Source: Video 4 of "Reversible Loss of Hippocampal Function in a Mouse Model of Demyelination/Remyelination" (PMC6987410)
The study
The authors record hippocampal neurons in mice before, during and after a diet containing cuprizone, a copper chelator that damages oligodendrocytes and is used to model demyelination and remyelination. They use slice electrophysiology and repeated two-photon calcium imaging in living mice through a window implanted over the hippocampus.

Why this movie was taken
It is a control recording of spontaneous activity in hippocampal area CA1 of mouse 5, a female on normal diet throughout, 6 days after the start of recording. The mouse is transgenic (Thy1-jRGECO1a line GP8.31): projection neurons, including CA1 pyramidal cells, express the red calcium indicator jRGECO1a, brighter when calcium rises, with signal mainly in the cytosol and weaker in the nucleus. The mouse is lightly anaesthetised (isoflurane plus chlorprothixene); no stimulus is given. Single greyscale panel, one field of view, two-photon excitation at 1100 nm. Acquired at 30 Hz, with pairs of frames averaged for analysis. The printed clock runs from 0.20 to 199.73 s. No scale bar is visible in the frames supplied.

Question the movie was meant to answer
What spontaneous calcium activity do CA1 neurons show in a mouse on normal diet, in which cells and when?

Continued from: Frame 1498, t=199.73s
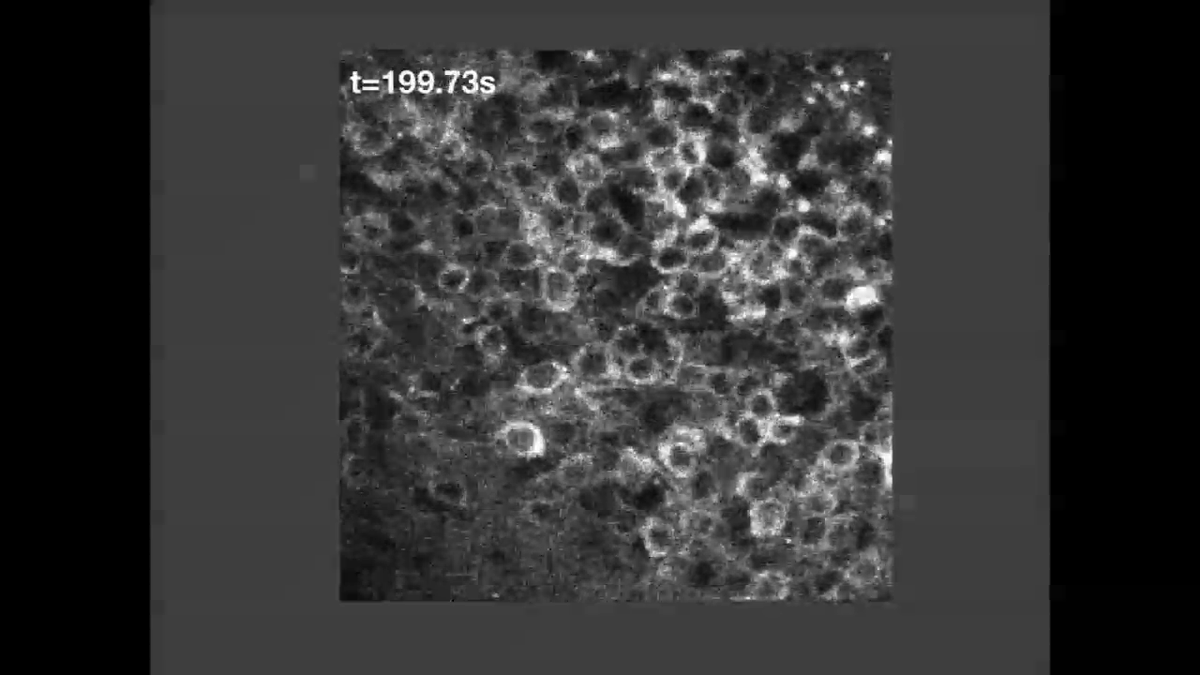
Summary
CA1 pyramidal cells integrate excitation from CA3 and entorhinal cortex under local inhibition. When one fires, especially in a burst, calcium enters and jRGECO1a brightens, then the signal fades as pumps and buffers clear the calcium. Over 200 s, scattered cells do this in irregular turns while most neighbours stay dim: of about 200 soma-sized spots that were active at some time, about 3% are bright on average and no more than about 10% at once. The typical active spot brightens about twice a minute and the busiest about ten times; strong signals halve in about 0.4 s. Two somata were already in transients at 0.20 s, and their decay by 3.27 s confirmed it. Different small sets were bright at 36.07, 72.53 and 149.00 s, with quiet spells between, for example at 35.67 and 165.47 s. Several separated cells overlapped at 23.67, 30.07, 47.67, 69.33, 84.53, 92.53, 105.73, 163.87 and 165.87 s, and most widely at 96.53 s. Some overlaps were staggered over about a second; those at 23.67 and 165.87 s began within 0.4 s, but cells that joined later burst separately. The small round, oval and central somata each burst more than 20 times. Thin processes also carried calcium, probably in dendrites. At 199.73 s activity was still sparse, with no visible layer-wide event, progressive silencing or lasting calcium rise across the layer.

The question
The movie answers this largely for the cells in view. It shows sparse, irregular somatic transients spread across the resolved layer, many recurring in the same cells, throughout the recording. The frames at 0.20, 36.07, 72.53, 149.00 and 199.73 s show the changing active cells, and 101.33 to 104.13 s shows one complete rise and fall. Followed in 0.4 s steps, spots beyond touching distance brighten together about as often as when their timings are shuffled, and no rhythm stands out. A weak excess of joint activity is not excluded. This fits other work in which isoflurane lowers correlations between CA1 cells, which depend only mildly on distance, and shortens their calcium transients (PMC8016109), so anaesthesia may shape the pattern. Spike numbers and synchrony finer than 0.4 s cannot be settled. Dim cells may be silent or weakly labelled. One mouse and one session cannot show what is typical of normal diet or how cuprizone changes it.

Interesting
First, touching somata usually burst separately: three neighbours took turns at 28.47, 30.87 and 32.07 s, although two of them shared a burst at 69.33 s. Of nine touching pairs followed, eight shared bursts about as often as chance predicts; only the oval cell and its partner shared more, nine bursts against about four expected, and some of that may be light spilling between them. Cell-specific input and inhibition could explain the independence. I am confident of the pattern but not its cause. Comparing pairwise correlation with distance, before and after silencing interneurons, would test it.

Second, the matched onsets at 23.67 and 165.87 s could reflect a CA3 volley, perhaps a sharp-wave ripple. Confidence is low, since groups of this size among well-separated cells are within what independent firing produces. Simultaneous field recording at full frame rate, plus CA3 silencing, would distinguish these.

Third, a process beside the oval cell lit with that soma at 112.2 and 145.40 s, yet flared at 152.2, 163.1 and 164.67 s with little or no somatic rise. Neurites of at least two cells probably overlap there, but local dendritic calcium events are possible; confidence in either is modest. Sparse labelling with fast multi-plane imaging could trace the process to its soma, and blocking NMDA receptors would test whether a local event depends on synaptic input.

